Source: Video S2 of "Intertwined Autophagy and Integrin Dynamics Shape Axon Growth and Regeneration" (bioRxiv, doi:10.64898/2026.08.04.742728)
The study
The authors culture pieces of dorsal root ganglia from adult mice for three days on laminin, so that sensory axons grow out, and film autophagic vesicles and integrin in the distal axons and growth cones, with and without cutting the axons.

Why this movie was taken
It is part of the basic description of growth cones of uninjured axons. The mice carry a tandem RFP/EGFP-LC3B autophagy reporter, but this movie appears to show only one channel, β1 integrin, in cyan. Integrin is labelled live with an Alexa Fluor 647-conjugated anti-β1 integrin (CD29) antibody, applied for 20 minutes at room temperature and then washed off. Single panel, spinning disk confocal, 63× objective, 37 °C, 1 frame per second for 2 minutes; the printed clock runs from 0 to 119 s. The length of the scale bar is not stated for the movie (5 µm in the matching figure).

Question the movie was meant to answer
Where is β1 integrin found in the growth cone, and does the label move or change over two minutes, and how?

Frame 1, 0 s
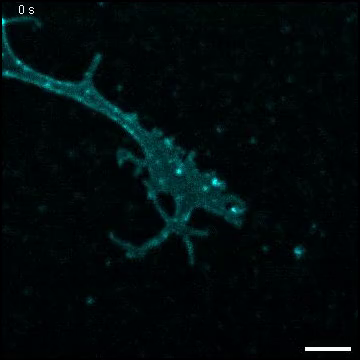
A sensory axon from an adult dorsal root ganglion ends here in a growth cone, the motile tip that grips laminin and steers outgrowth. Integrins, α subunits paired with β1, bind laminin outside and, through adaptors such as talin, couple to actin inside, so that actin flow and myosin pull become traction. In other cells and growth cones, integrins also diffuse in the membrane, cluster into adhesions, and are endocytosed and recycled or degraded. The antibody was applied to living axons, so it mainly marks β1 integrin that was at the surface during labelling, plus any taken up since; the movie asks where that pool sits and whether it moves.

At the start, β1 integrin covers the whole terminal: the axon shaft, where label is stronger along the margins as expected for plasma membrane, the broad growth cone body, and its filopodia and branched processes. The growth cone is spread and irregular, with short protrusions along its flanks and a branched extension joined to the body by thin strands around an open gap. A few much brighter puncta lie in the body and near the leading end; they could be surface clusters or endosomes, which one frame cannot separate. Spots off the cell are probably antibody or membrane remnants on the substrate.

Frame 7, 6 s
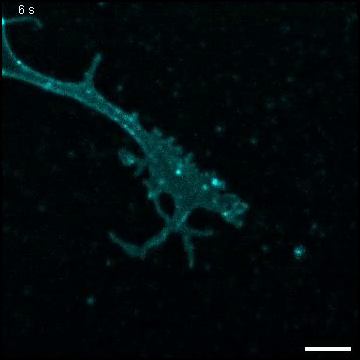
The growth cone is reshaping its edge within seconds while the axon shaft and central body keep their outline, so membrane carrying β1 integrin is being moved about at the periphery. At the leading end, the bright punctum beside the small opening slides inward along the margin, about 1 µm in 6 s if the bar is 5 µm, dimming by 4 s and partly brightening again as the rim rearranges into folded loops. Actin retrograde flow could carry such a cluster or fold; in other sensory growth cones lamellipodia flow back at about 0.08 µm/s (PMC4713067), the same order but slower, so collapsing membrane may add to it. A hooked protrusion on the flank curls into a rounded loop, probably by actin-driven ruffling, and folding can brighten label without recruiting integrin.

The bright puncta do not behave alike. Two strong ones, in the body and near the far flank, barely move, which fits anchored clusters or stationary endosomes. Another on the upper flank fades by about 4 s, and a streak on a strand to the branched extension peaks at about 4 s, then dims. Cluster dispersal, endosome movement or departure from the focal plane could explain these losses; bleaching alone would not, since neighbouring puncta persist.

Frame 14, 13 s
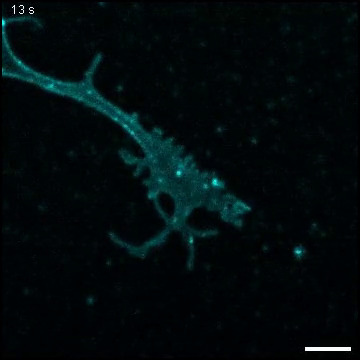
The growth cone keeps remodelling its tip and flank protrusions while its body and shaft hold position, so β1 integrin rides on a mobile periphery around a steadier core. At the leading end, the looped ruffle collapses into a narrower, pointed margin that reaches slightly farther out by about 10 to 11 s. The punctum that slid inward along the rim stops at the inner margin by about 8 s, stays bright to 10 s and is lost at 11 s as the fold flattens. Its travel and abrupt loss fit moving folded membrane, although a short-lived cluster carried by actin flow is possible. The bulb on the opposite flank loses its bright spot and slims into a finger, and one thin process of the branched extension lengthens slightly, probably by actin assembly.

A new punctum brightens within the downward filopodium at 12 to 13 s without a visible track leading to it. It could be local clustering, an endosome entering focus or a fast arrival. The two strong puncta stay in place and bright, so that pool is held, at the surface or inside.

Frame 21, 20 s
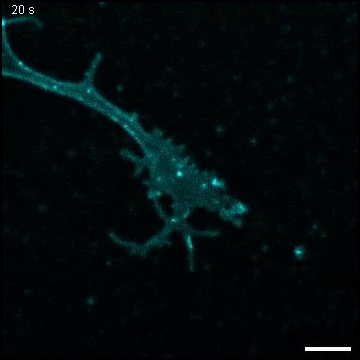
The growth cone's tip switches from reaching out to folding back, and β1 integrin signal builds up there as the margin compacts. The pointed edge brightens along its rim from 14 s, and from about 16 s the point draws back slightly, becoming a blunt, bright patch by 20 s. Actin retrograde flow or myosin pull probably gathers the membrane; folding could explain the brightening, though integrin clustering may add to it.

In the downward filopodium, the new punctum persists and spreads into a streak along the shaft by 18 to 20 s, while the filopodium narrows and its tip extends slightly. A brief focus shift is therefore less likely; an elongating cluster, a tubular endosome or several unresolved carriers all fit.

The axon shaft also shows movement: a bright punctum has crept toward the growth cone since the start, by about 0.9 µm if the bar is 5 µm, leaving a dimmer spot behind. Stop-and-go endosome transport probably explains this, though a surface cluster is possible.

The finger on the opposite flank thins, and a spot where the branched extension joins its strands strengthens. The two strong puncta still hold position, although the one near the far flank broadens, so it may be several structures or lie on moving membrane.

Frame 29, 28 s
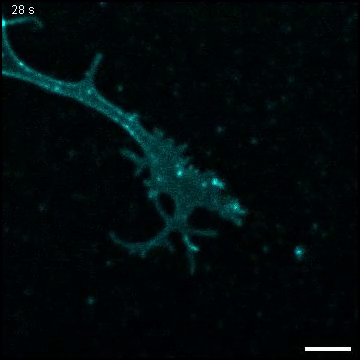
The growth cone relaxes its compacted tip and bends its downward filopodium, while β1 integrin in the body stays largely held. The bright patch at the tip persists to about 25 s, then dims and breaks into a smaller spot with short fingers at the margin. This reversal favours a transient fold over a lasting adhesion, though brief clustering remains possible.

In the downward filopodium, the integrin streak tilts sideways from about 21 s, and its end brightens at a kink or small side spur by 23 to 25 s; the dimmer shaft continues beyond it. The label probably follows a buckling shaft or a budding side process, so the streak need not be a carrier travelling along it.

The spot where the branched extension joins its strands lasts until 23 s and is gone at 24 s, without a visible track. Rapid departure, a focus change or dispersal could explain that. The two strong puncta remain in place, so the stable pool persists beside a remodelling edge.

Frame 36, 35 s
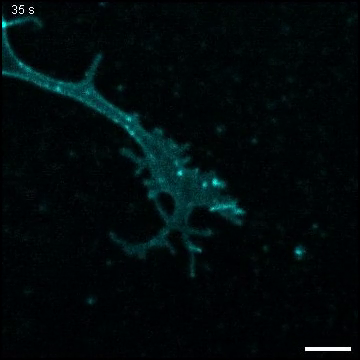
The growth cone's leading end gathers β1 integrin into a straight band within seconds. The tip spot broadens by 30 s and becomes a sharp streak by 32 s, running back along the margin beside the gap, then lasts to 35 s. No single punctum tracks along this path, so carrier transport is less likely than membrane folding, with a ruffle or filopodium probably laid back along the edge by actin flow. Integrin aligning on an actin bundle as a linear adhesion is also possible, and persistence would help separate the two.

In the downward filopodium, the bright streak now ends in a distinct side spur while the dimmer shaft continues and lengthens slightly, favouring a side process over simple buckling. On the branched extension, the curved process broadens into a small sheet as a neighbouring finger shortens.

The two strong puncta stay put, and a weaker one beside the flank punctum brightens in place, so local accumulation or a focus change fits better than arrival along the body.

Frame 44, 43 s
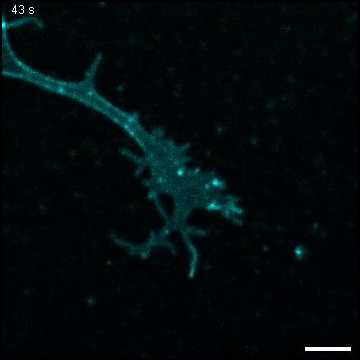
The growth cone breaks up its band of β1 integrin while its body and neck keep their shape. From about 36 s the straight streak at the leading end becomes uneven, then separates into a bright inner spot and a ragged patch at the tip, both still present at 43 s. This fits a collapsing fold or bundle; the inner spot could be compacted membrane or a remaining cluster, so a short linear adhesion there is not excluded.

In the downward filopodium, the side spur shortens into a kink by 38 to 39 s, then the shaft becomes a smooth, brighter bend. The earlier preference for a side process over buckling is therefore weaker: a spur zipping onto the shaft or a relaxing buckle both fit.

The two strong puncta stay put, but the weaker one beside the flank punctum dims and shifts slightly toward the tip, so its gain was transient and it is not fixed. In the shaft, the moving punctum sets off again after a pause at about 22 to 31 s, gaining roughly 0.5 µm toward the growth cone by 43 s if the bar is 5 µm. The pause and restart fit motor-driven endosome transport better than steady cortical drift.

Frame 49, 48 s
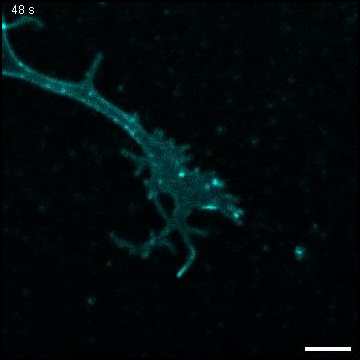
The growth cone keeps β1 integrin aligned at part of its leading margin while its downward filopodium swings sideways. The inner spot left by the broken band narrows from about 45 s into a sharp streak along the edge facing the gap, still present at 48 s. This segment persists locally, so integrin held along an actin bundle is plausible, although a tightened membrane fold would look similar. Farther out, the ragged tip patch condenses into a small bright spot by 48 s, probably as membrane compacts.

The filopodium's distal half pivots about its bend toward the branched extension, mainly from 45 s, with little change in length, and its end brightens. Integrin label there evidently does not mean firm anchorage. Actin-driven bending or torque in the shaft is a likely cause, with passive swinging also possible. The two strong puncta remain essentially in place.

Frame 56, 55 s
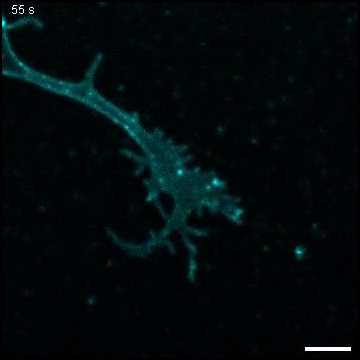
The growth cone releases the β1 integrin aligned along its leading margin as that edge loosens into a ragged fringe. The streak beside the gap stays sharp to about 50 s, slides slightly inward, tilts and shortens by 52 to 53 s, and is essentially gone by 54 s; by 55 s small fingers project there. Its inward slide and loss together with the edge opening out favour an unfolding membrane rim or dispersing actin bundle, although rapid turnover of a short-lived adhesion remains possible. The tip's bright spot also spreads into a diffuse patch.

In the shaft, the moving punctum reaches its farthest point at about 52 s, roughly 2 µm ahead of its start if the bar is 5 µm, and dims. That directed run, averaging about 0.04 µm/s, is slow and interrupted, as expected of an endosome that moves in bouts.

The downward filopodium swings back and straightens, mainly between 50 and 53 s, and its bright end becomes a broader patch near the tip. This reversal fits flexing of an unanchored shaft better than steady steering.

The punctum in the body creeps slightly toward the axon, while the flank punctum holds still. It is therefore not rigidly fixed: a cluster coupled to actin retrograde flow or a slowly moving endosome would fit.

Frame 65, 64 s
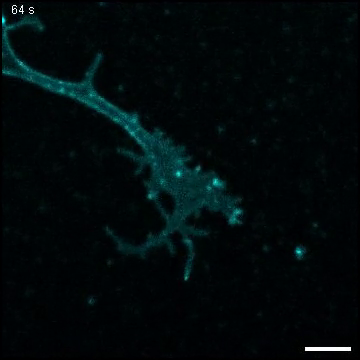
The growth cone smooths the ragged margin facing the gap and compacts its tip, so β1 integrin signal again follows edge remodelling. The small fingers there shorten and merge into a more even edge from about 58 s, probably as veil fills between them or they are drawn back. The diffuse patch at the tip tightens into a bright, lobed clump from about 58 s, fitting gathered membrane, with some clustering possible.

In the shaft, the moving punctum turns around and runs back about 0.5 µm between 55 and 64 s if the bar is 5 µm. Reversal along the axon favours a carrier driven by opposing motors over passive forward drift, although the movie does not show motors.

In the downward filopodium, the broad patch separates from a small spot at the very tip by 58 s, then thins away, leaving a slender, curved shaft with the tip spot by 64 s. Relaxing folded membrane fits; spread or loss of a cluster is also possible. In other cells, integrins can concentrate at filopodial tips (PMC5651867).

A spot brightens on a short flank finger from about 60 s, without a visible incoming track. The body punctum first edges toward the tip, then shifts about 0.2 to 0.3 µm toward the axon by 64 s, so it shuttles. The flank punctum stays put.

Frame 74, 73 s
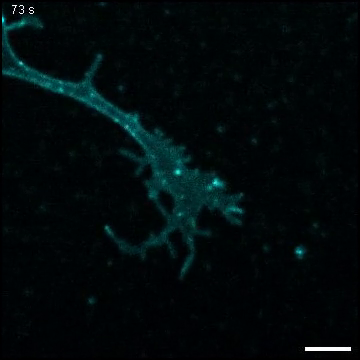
The growth cone opens its compacted tip into separate fingers, and the concentrated β1 integrin redistributes with the membrane. The lobed clump holds to about 68 s, loosens by 70 s and splays into several short projections by 73 s, the middle one brightest. This supports gathered membrane unfolding over a lasting adhesion, probably around actin bundles that now push outward or had been folded together.

The body also widens its neck, by about half within 8 s, filling the notch above the downward filopodium, probably by veil advance. Two faint puncta appear in this widened region by 73 s without a visible incoming track, so local clustering or endosomes entering focus remain open.

The filopodium bends its distal half toward the branched extension, and its tip spot spreads along that half at 68 to 71 s before fading, which argues against a persistent tip adhesion. Meanwhile, the extension's curved process brightens at its end from about 66 s, by clustering or membrane thickening. The flank-finger spot is gone by 66 s. The flank punctum stays in place, while the body punctum drifts slightly toward the axon.

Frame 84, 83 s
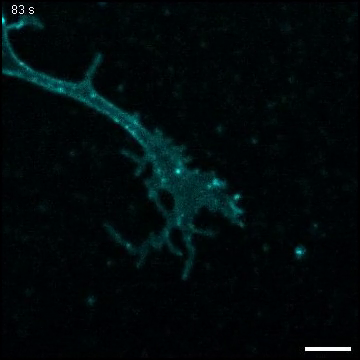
The growth cone shifts β1 integrin label between fingers at its tip, while one weaker punctum creeps through the widened neck. The middle tip finger's bright streak shortens and loses prominence as label strengthens at the end of the upper finger from about 77 s, becoming a compact spot by 83 s. Finger retraction and membrane compaction could explain this, as could brief clustering in the finger; no carrier is seen passing between them.

The neck punctum brightens by 78 s, drifts slowly toward the branched extension through 81 s, then fades into a short streak. Short-range endosome movement fits, but so does a surface cluster carried by the cortex. A second neck punctum, bright at 74 to 75 s, is gone at 76 s as a spot strengthens at the base of the downward filopodium, where it stays to about 82 s. A hop of under 2 µm into the filopodium is possible, but weak label was already there, so transfer is not shown.

On the branched extension, the curved process loses its bright end around 76 s, so that enrichment was not a lasting adhesion. A separate spot near its bend was already faintly visible before the end dimmed, which argues against simple transfer. Nearby fingers lengthen and bend, probably by actin assembly. The flank punctum holds position; the body punctum still shifts by a few tenths of a micrometre.

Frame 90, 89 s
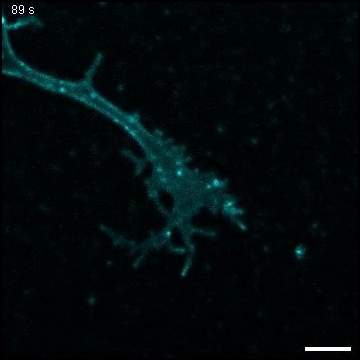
The growth cone draws its upper tip finger back into the margin, and the β1 integrin spot at its end moves with it. The compact spot stays bright while edging inward from about 86 s, then shifts furthest between 88 and 89 s and spreads into a broader patch. Finger retraction, probably by actin retrograde flow or myosin pull, explains this better than a fixed adhesion. The lowest tip finger extends slightly, so neighbouring fingers are controlled separately.

Where the branched extension joins its strands, a spot strengthens from about 85 s and persists to 89 s. The fading streak in the neck overlaps with it in time, which argues against one carrier simply moving between them; local clustering or an endosome entering focus remain possible.

On the extension, the spot near the process's bend disperses by 88 s as the process straightens, and a small curved finger swings across until its end meets the downward filopodium at about 88 to 89 s, as far as this resolution can tell. The body punctum moves about 0.3 µm back toward the tip, so it keeps reversing; the flank punctum stays put.

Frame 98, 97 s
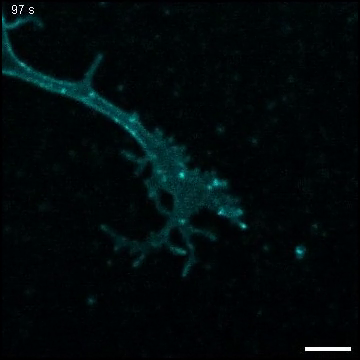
The growth cone folds its tip back toward the gap, and β1 integrin label collects along that edge. The broad patch left by the retracting upper finger moves inward to about 92 to 93 s, then flattens along the margin. By 97 s it has become a bright inner spot and a separate outer patch. Retrograde actin flow or myosin pull probably gathers the membrane, with clustering possible at the inner spot. The lowest tip finger changes little in length, yet its end holds a compact spot that strengthens by 97 s; membrane curling or a filopodial tip cluster could explain it.

The branched extension's small curved finger stays against the downward filopodium, and β1 integrin brightens along its distal part, clearly by 94 s. Clustering at a self-contact is possible, but overlap or stacking of membrane would also brighten it.

At the junction of the branched extension, the spot lasts to 94 s and is gone by 96 s, while another strengthens nearby in the neck. Both are visible at 94 s, so one intact carrier moving back is unlikely; separate endosomes or clusters fit better.

The body punctum creeps slightly toward the tip, further evidence against steady rearward flow. The flank punctum stays put.

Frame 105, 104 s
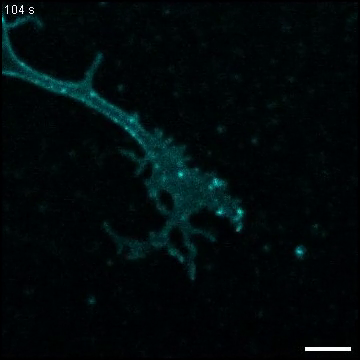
The growth cone swings its lowest tip finger in toward the gap, and the β1 integrin spot at its end travels with the finger instead of staying gripped to the laminin. The spot is compact to 101 s, then shifts inward by 102 s and stretches into a dimmer streak by 104 s. Membrane curling now looks likelier than a fixed tip adhesion, though a mobile tip cluster still fits. The outer patch beside it condenses into a bright spot from about 100 s, probably as membrane gathers at the finger's base, while the inner spot holds place.

The neck punctum persists to about 102 s and then fades without a visible exit track, so dispersal or departure from focus are both possible.

The downward filopodium swings away from the branched extension from about 97 s and is still moving at 104 s, again flexing as if unanchored. The small curved finger pivots with it and keeps its bright, rod-like label to about 102 s, then breaks into spots at 103 to 104 s as the two begin to part. On the extension, a finger merges into a broader sheet by 102 s, probably by veil filling. The body and flank puncta stay essentially in place.

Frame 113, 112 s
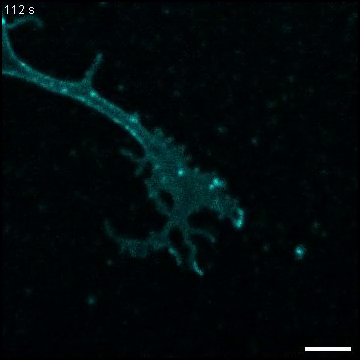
The growth cone compacts its tip into a curved, integrin-rich rim and loses the separate β1 integrin spot beside the gap. The lowest tip finger shortens and merges with the neighbouring bright spot from about 107 s, and the joined rim persists to 112 s with its strongest label at the lower end. Membrane folding as the finger is drawn in probably concentrates the label, though clustering may add to it. The inner spot holds to 106 s, spreads into a faint streak by 107 to 108 s and is gone by about 110 s without a track toward the rim, which favours dispersal or unfolding over carrier transport.

The downward filopodium swings farther from the branched extension and narrows, and its end brightens by 111 to 112 s. It also separates clearly from the small finger by about 110 s, so their contact or close apposition was temporary. The opening between the strands shrinks, probably as thin veil spreads into it.

The flank punctum stays put. The second lobe now beside it is the weaker neighbouring punctum, which has crept about 0.4 µm closer since the start if the bar is 5 µm, so this is two structures drawing together, not one splitting. The body punctum shifts only slightly toward the axon.

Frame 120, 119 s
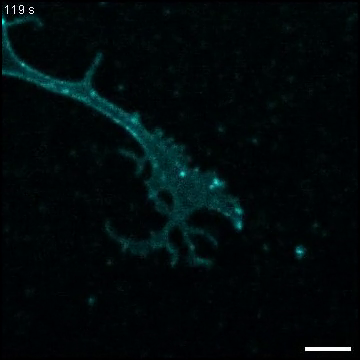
The growth cone breaks up the curved, β1 integrin-rich rim at its tip while the margin facing the gap fills into a smooth arc. The rim holds to about 117 s, then separates into an upper and a lower spot by 118 s. A small finger projects from the gap margin from about 113 s; its end brightens by 117 s and merges into that edge by 119 s. Unfolding membrane and veil advance fit best, though short-lived clusters cannot be excluded. The opening between the strands keeps shrinking, also by probable veil spreading.

The downward filopodium bends almost to a right angle, its distal part swinging farther from the branched extension by 117 s; its bright end then dims, again arguing against a firm tip adhesion. The body punctum creeps slightly toward the tip, and the flank punctum and its close neighbour stay put.

Over two minutes, β1 integrin remains across the terminal, with long-lived puncta beside label that shifts within seconds at a remodelling edge. No clear long-range carrier run is seen inside the growth cone. In the shaft, one punctum ran forward, reversed and is now creeping forward again, about 2 µm ahead of its start if the bar is 5 µm, which is probably endosomal movement; most other puncta cannot be assigned to endosome or surface.

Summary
A sensory growth cone grips laminin through integrins, and in other systems adaptors such as talin link these to flowing actin to produce traction. Here, antibody-labelled β1 integrin covers the axon shaft, growth cone body, filopodia and branched extension throughout 0–119 s.

The shaft and body hold position while the edge remodels within seconds, with little net advance. At the tip, a punctum slides inward along the margin (0–8 s), then label gathers as the margin compacts (14–25 s), aligns along the edge facing the gap (31–37 s, partly again 45–53 s) and clumps at about 58–68 s. It splays into fingers by 73 s and collects again in a curved rim (107–117 s). Actin-driven folding and unfolding of membrane probably explains most of this, though brief clustering may contribute. The downward filopodium swings and bends repeatedly, so its label does not mark firm anchorage.

Two strong puncta, in the body and near the far flank, persist throughout. Other puncta in the growth cone appear and vanish within seconds to tens of seconds. In the shaft, one punctum moves about 2 µm forward by 52 s, turns back, then creeps forward again (distances assume a 5 µm bar).

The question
The movie answers this partly. Location is clear: β1 integrin is spread over the whole terminal, is enriched in puncta along shaft and growth cone, and intermittently concentrates at the leading margin (0, 28, 55, 89 and 119 s). Change is also clear, in three forms: edge label is rearranged within seconds as membrane moves; puncta in the growth cone mostly stay or shuttle by less than 1 µm; and one shaft punctum makes a slow, interrupted, reversing run.

The mechanism is not settled. No long-range carrier run could be followed in the growth cone; a weak punctum drifts through the neck at 73–81 s. The reversing run makes an endosome likely in the shaft, but one antibody channel, without a membrane or endosome marker, cannot separate surface clusters from endosomes elsewhere, or recruitment from folding.

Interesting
1. The body and flank puncta last two minutes but differ. The flank one stays within about 0.1 µm, as an adhesion or docked endosome might, while a weaker neighbour creeps up to it and gives a two-lobed look. The body one shuttles about 0.6 µm along the axon's direction, reversing several times, which argues against a fixed adhesion and suits a tethered endosome, with moderate confidence. In another growth cone of this study (Video S3), one bright β1 punctum overlaps the co-imaged, probably autophagy-reporter, signal and another does not at the start, so such puncta may be of mixed kind. Quenching surface antibody and imaging paxillin, Rab11 and LC3 would test this, with Fab fragments checking for antibody-induced clustering.

2. The edge facing the gap twice holds linear label, then loses it as the margin opens. Folding seems likelier than adhesion, with moderate confidence; lamellipodia of other sensory growth cones do lift off the substrate (PMC4713067). The ratio of integrin to a membrane dye, with F-actin and talin imaged by TIRF, would separate them.

3. The shaft punctum can be followed in every frame: forward until 52 s with a pause near 22–31 s, back about 0.8 µm by about 80 s, then forward again. Its mean forward speed is only about 0.04 µm/s. Two fainter shaft puncta creep forward without a clear large reversal, so slow cortical drift may also exist. In other neurons, axonal Rab11 vesicles include static and bidirectional ones (PMC5702059). Nocodazole and Rab11 co-imaging would test whether microtubule transport is responsible.

4. A small finger of the branched extension lies against the downward filopodium from about 89 to 103 s, and integrin label brightens along it. Contact-induced clustering is possible, but overlapping membrane is as likely.

